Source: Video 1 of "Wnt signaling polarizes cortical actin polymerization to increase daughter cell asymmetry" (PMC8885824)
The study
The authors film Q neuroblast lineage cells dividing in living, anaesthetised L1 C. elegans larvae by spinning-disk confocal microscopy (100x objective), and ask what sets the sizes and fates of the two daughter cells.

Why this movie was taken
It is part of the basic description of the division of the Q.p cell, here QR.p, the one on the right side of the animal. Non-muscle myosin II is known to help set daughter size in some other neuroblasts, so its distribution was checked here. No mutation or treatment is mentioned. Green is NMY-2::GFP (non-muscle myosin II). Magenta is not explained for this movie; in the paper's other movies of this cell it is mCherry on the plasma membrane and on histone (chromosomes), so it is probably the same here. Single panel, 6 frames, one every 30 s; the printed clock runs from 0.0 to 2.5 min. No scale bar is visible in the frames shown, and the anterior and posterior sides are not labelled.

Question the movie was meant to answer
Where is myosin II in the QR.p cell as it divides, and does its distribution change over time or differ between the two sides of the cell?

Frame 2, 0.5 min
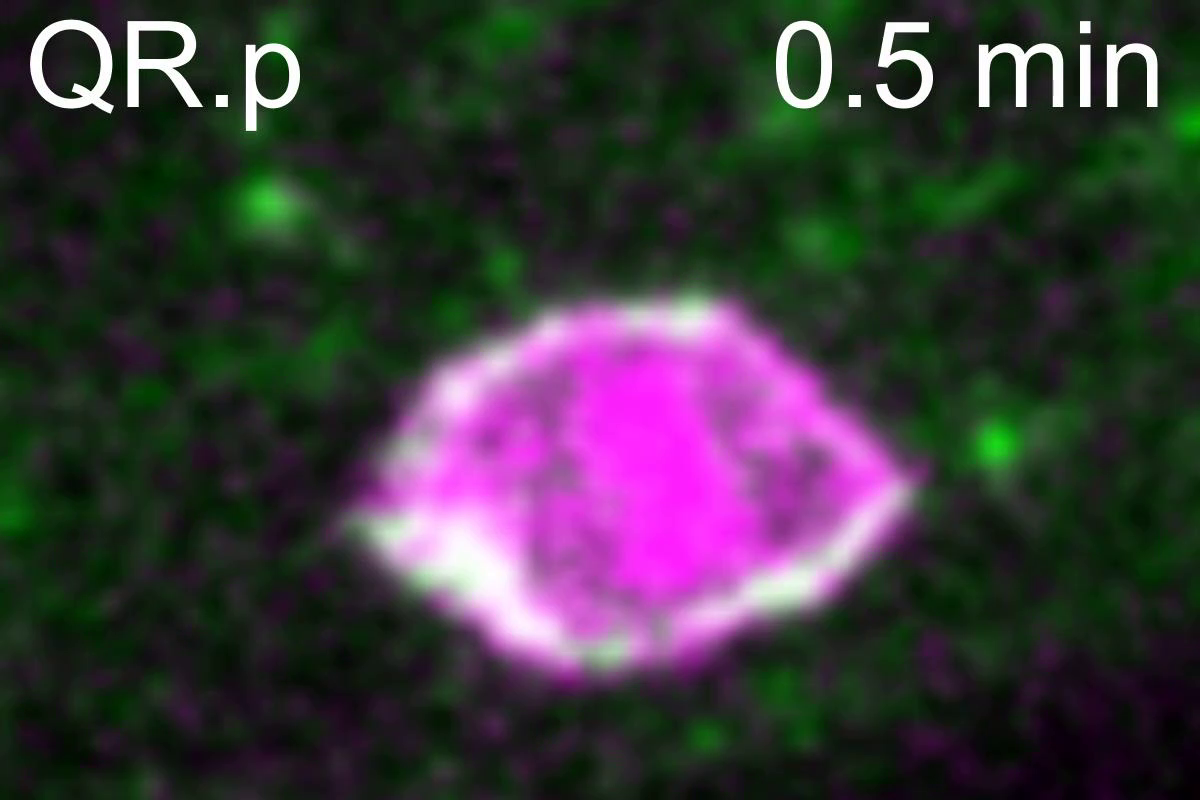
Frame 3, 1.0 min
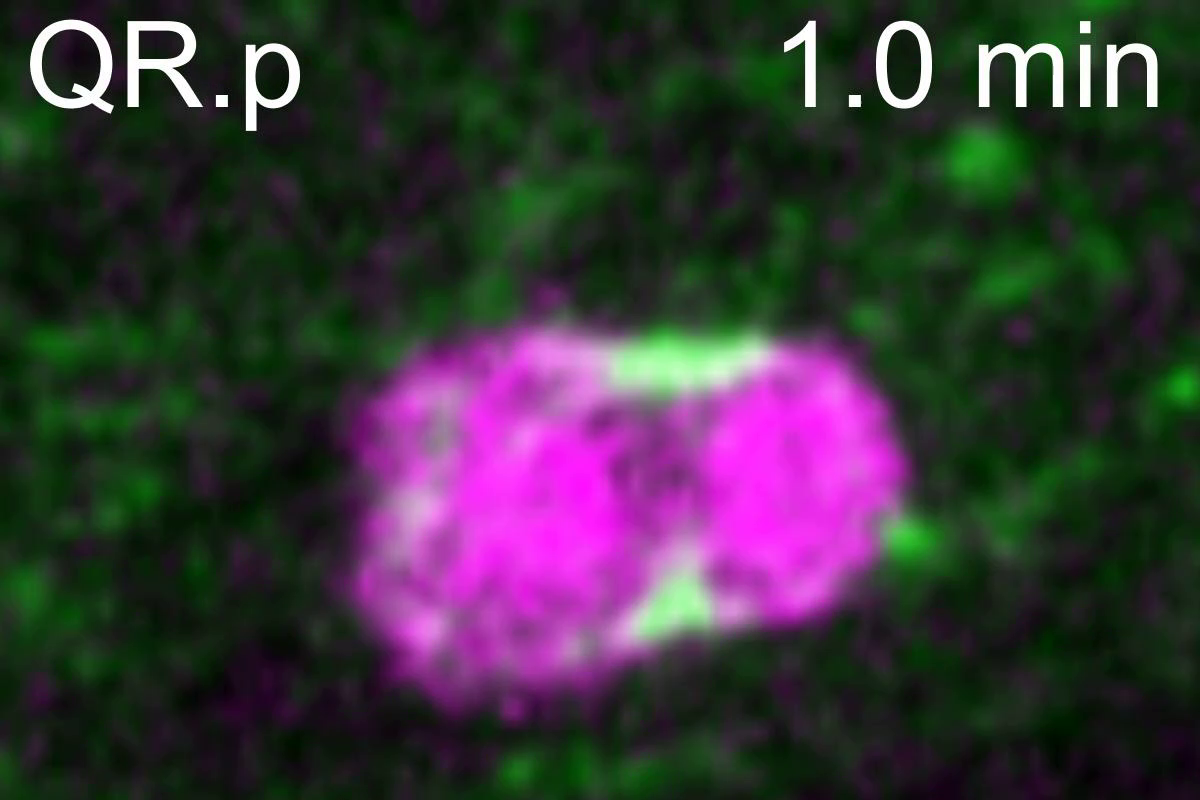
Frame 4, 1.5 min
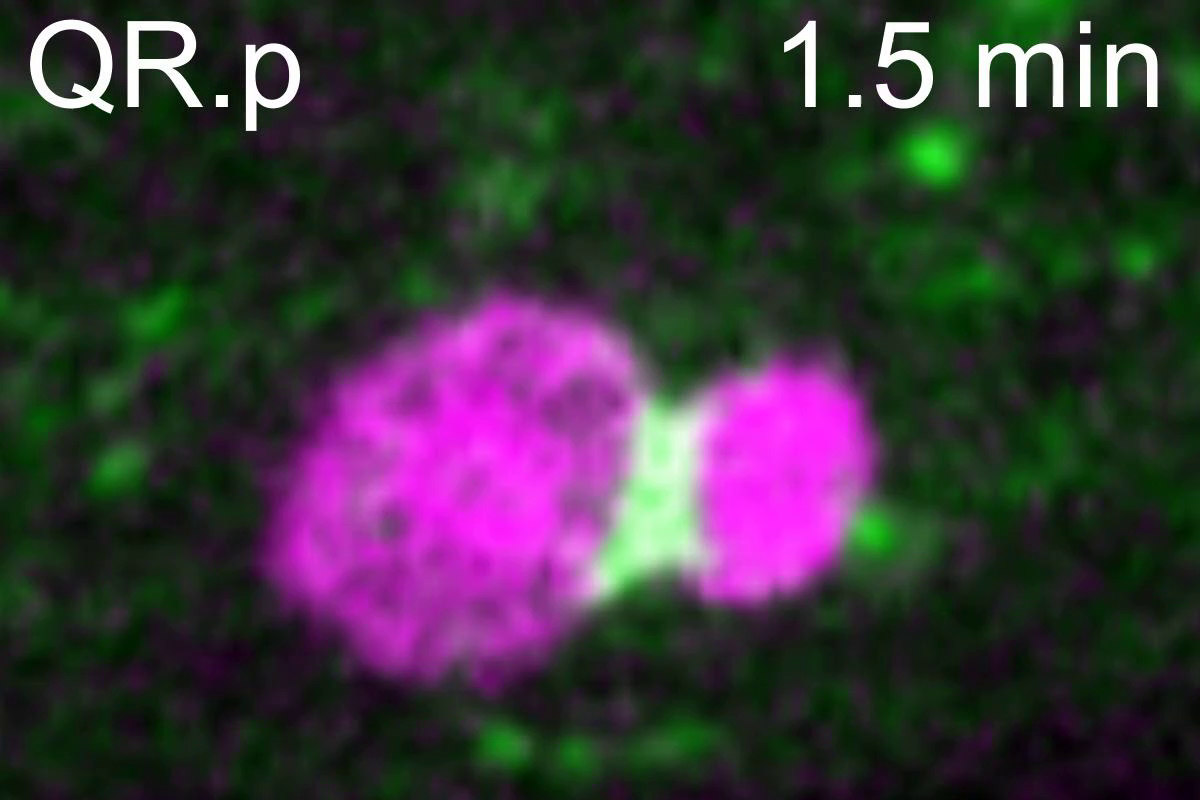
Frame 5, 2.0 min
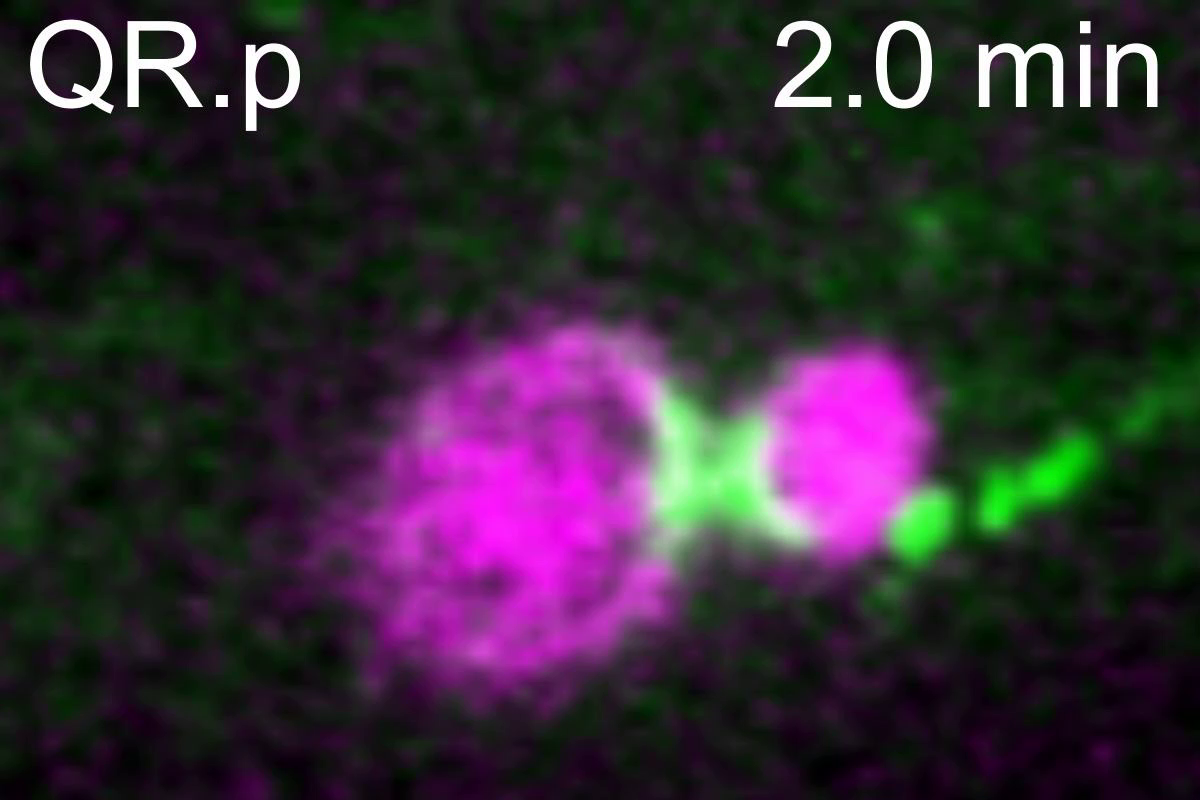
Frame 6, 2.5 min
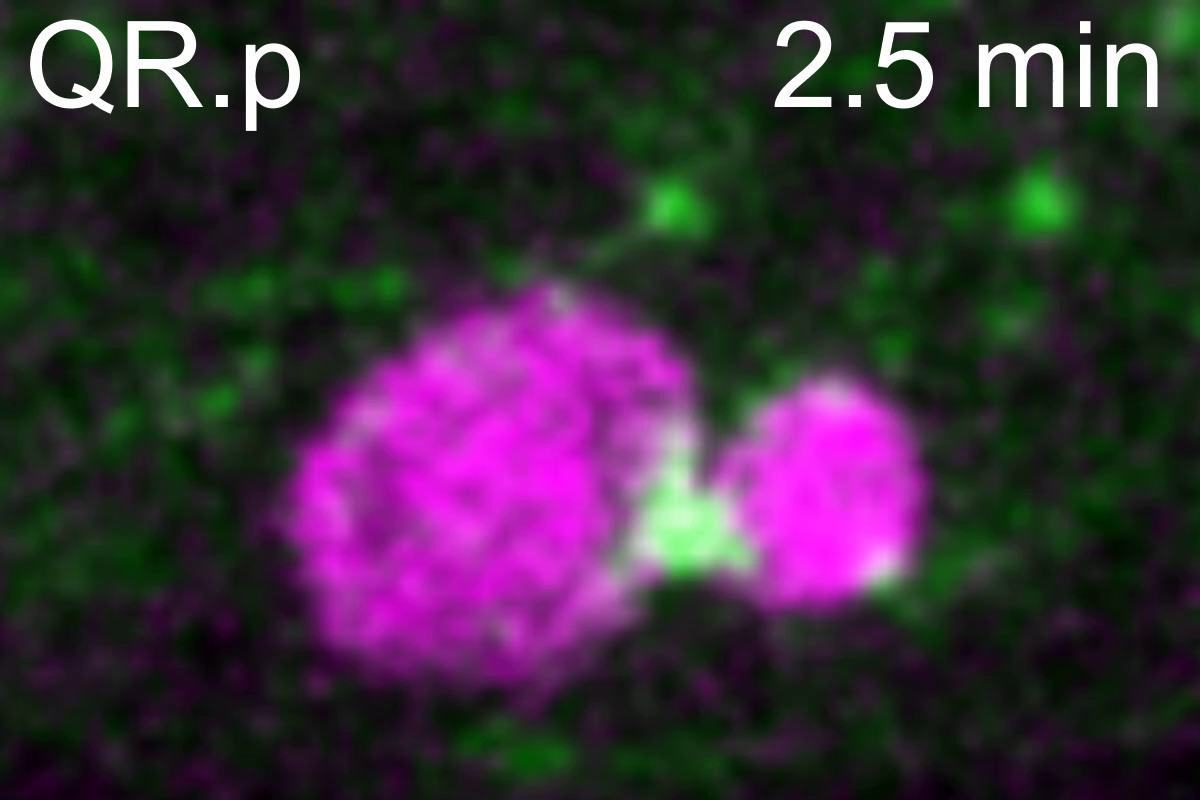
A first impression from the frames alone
The size difference grows during ingression: the larger half expands while the smaller half compacts. Seen: at 1.0 min the furrow is off-centre but the halves differ only moderately. By 1.5 min the larger half has broadened while the smaller half is shorter and more compact, and the difference persists to 2.5 min. The earlier notes measured an outline-area ratio rising from about 1.8 to about 2.7. Inference: placement of the furrow may not account for the whole asymmetry. Cytoplasm could be pushed through the open neck into a softer anterior side, or anterior membrane could expand. No myosin cap appears on the compacting side, so posterior cortical squeezing by a broad myosin cap is not supported. Actin-driven anterior expansion is possible but was not imaged here.

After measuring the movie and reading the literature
Daughter size gap widens while the cell divides
As this worm nerve-precursor cell pinches in two, its rear half loses outline area and its front half ends up larger, so the final size gap exceeds the starting one; this is the source paper's own main finding.

First, what was not tested: cell volume, flow through the neck, and cause. These movies are single planes with no trackable particles, so those tests cannot be run here.

What is seen is simpler. The QR.p neuroblast divides into a large anterior cell and a small posterior cell that dies. In Video 1 the large-to-small outline ratio is about 1.4 before furrowing, 1.7-1.9 at 1.0 min, 2.3-2.7 at 1.5 min and 2.6-2.8 at 2.5 min. The small half loses about a quarter of its area; the large half gains about a sixth. Total outline area shows no steady trend.

Some measurements cut against a tidy story. The value at 1.0 min depends on the cut (1.6-2.2), and an early automatic cut, misplaced away from the myosin bands, showed no rise. A crude volume proxy for the large half does not rise between 1.0 and 1.5 min, while the small half clearly falls. Shrinkage is therefore firmer than expansion in this cell, and after 1.5 min "persists" fits better than "grows".

The rise was measured in 2 of 2 wild-type QR.p movies that could be measured, Videos 1 and 3; Video 3 goes from 1.5 to 3.2. QL.p in Video 2 looks similar by eye, but its measured ratios wander and are unusable, because outlines leak into touching neighbours. Neither of 2 perturbed QR.p movies rises: with the Arp2/3 activator VCA on the whole membrane the ratio stays at 1.4-1.5, and in the wve-1 knockout it falls from 1.8-2.0 to about 1, noisily. I earlier described the VCA ratio as falling; that came from a bad cut and is withdrawn.

In this one cell no myosin cap sits on the shrinking side at 1.0-2.5 min. Posterior squeezing by such a cap is not supported, but nmy-2 mutants do have a Q.p size defect, so myosin is not ruled out.

The paper reports all of this. It gives a rise from 1.2 to 2.7, plots anterior gain and posterior loss for 9 QR.p and 10 QL.p cells, and shows that wve-1 stays near 1.2 with the spindle still displaced. Equalised Wnt signalling and apr-1 loss also reduce the ratio. Its Discussion proposes posterior cytoplasm moving through the furrow. One small mismatch: the text gives a 14% total enlargement, whereas Fig. S1a shows QR.p near 1.0.

The finding is real and its main inference is right, but it is already the central result of its source, so it scores low.

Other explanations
1. Focus, tilt or cut-placement artefact, about 8%. For: single planes, a soft 2.0 min frame, cut-dependent value at 1.0 min, a volume proxy that is not conserved. Against: frames 3, 4 and 6 have similar sharpness; all 1.0 min cuts near the myosin bands (1.6-2.2) lie below 2.5 min (2.4-3.0); Video 3 repeats it; the paper plots 9 QR.p and 10 QL.p cells.

2. Furrow placement or posterior furrow sliding alone, about 10% as the whole account. For: sliding changes the ratio in the same direction and was not separated from expansion here. Against: wve-1 keeps the displaced spindle but ends near 1.2 in the paper.

3. Posterior squeezing by a broad myosin cap, about 3%. Against: no such cap at 1.0-2.5 min in this one cell, and PMC11125515 reports no NMY-2 asymmetry in Q.p. For: the same study finds a Q.p size defect in nmy-2 mutants, so some myosin role remains.

4. Membrane addition alone, about 3%. Against: it would not shrink the posterior. The text says 14% enlargement, but Fig. S1a shows QR.p near 1.0 and marks only QL.p as significant. Video 3's total outline grows about 8% from first to last frame.

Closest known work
Nearest: PMC8885824 (source, opened). Same cell, same rise, same mechanism, and the same cytoplasm-flow proposal. Nothing is left as new.

PMC11125515 (opened in passages): same Q.p division; NMY-2 not asymmetric, but nmy-2 mutants have a size defect. It differs in addressing myosin, TOE-2 and PIG-1, not size over time in the passages read.

PMC5680339 (opened in passages): fly neuroblasts, biased cortical expansion tied to timed myosin flows; same general kind, different driver.

PMC10331462 (abstract in search only): SCAR and Arp2/3 at the apical cortex of fly neuroblasts.

PMC3032534 (Q.a polarised myosin): could not be opened.

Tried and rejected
- Automatic narrowest-cut at 1.0 min in Video 1: wrong place; replaced by the myosin-band cut.
- Narrowest-cut in early Video 3: 2.2, 1.3, 2.4 in frames 1-3, before a neck exists; the mid-centrosome cut was used instead.
- PH::VCA "1.9 to 1.5": the early cuts sat at or near the edge of the search range. With a mid-chromatin cut it is flat at 1.4-1.5, so I withdraw the fall.
- wve-1 outline now measured, but spikes, a failed chromatin pick at 13 min (0.5) and early values of 1.7-2.0 make it weak.
- QL.p watershed and line cuts both leak into neighbours.
- A posterior myosin cap was looked for and not seen at 1.0-2.5 min.

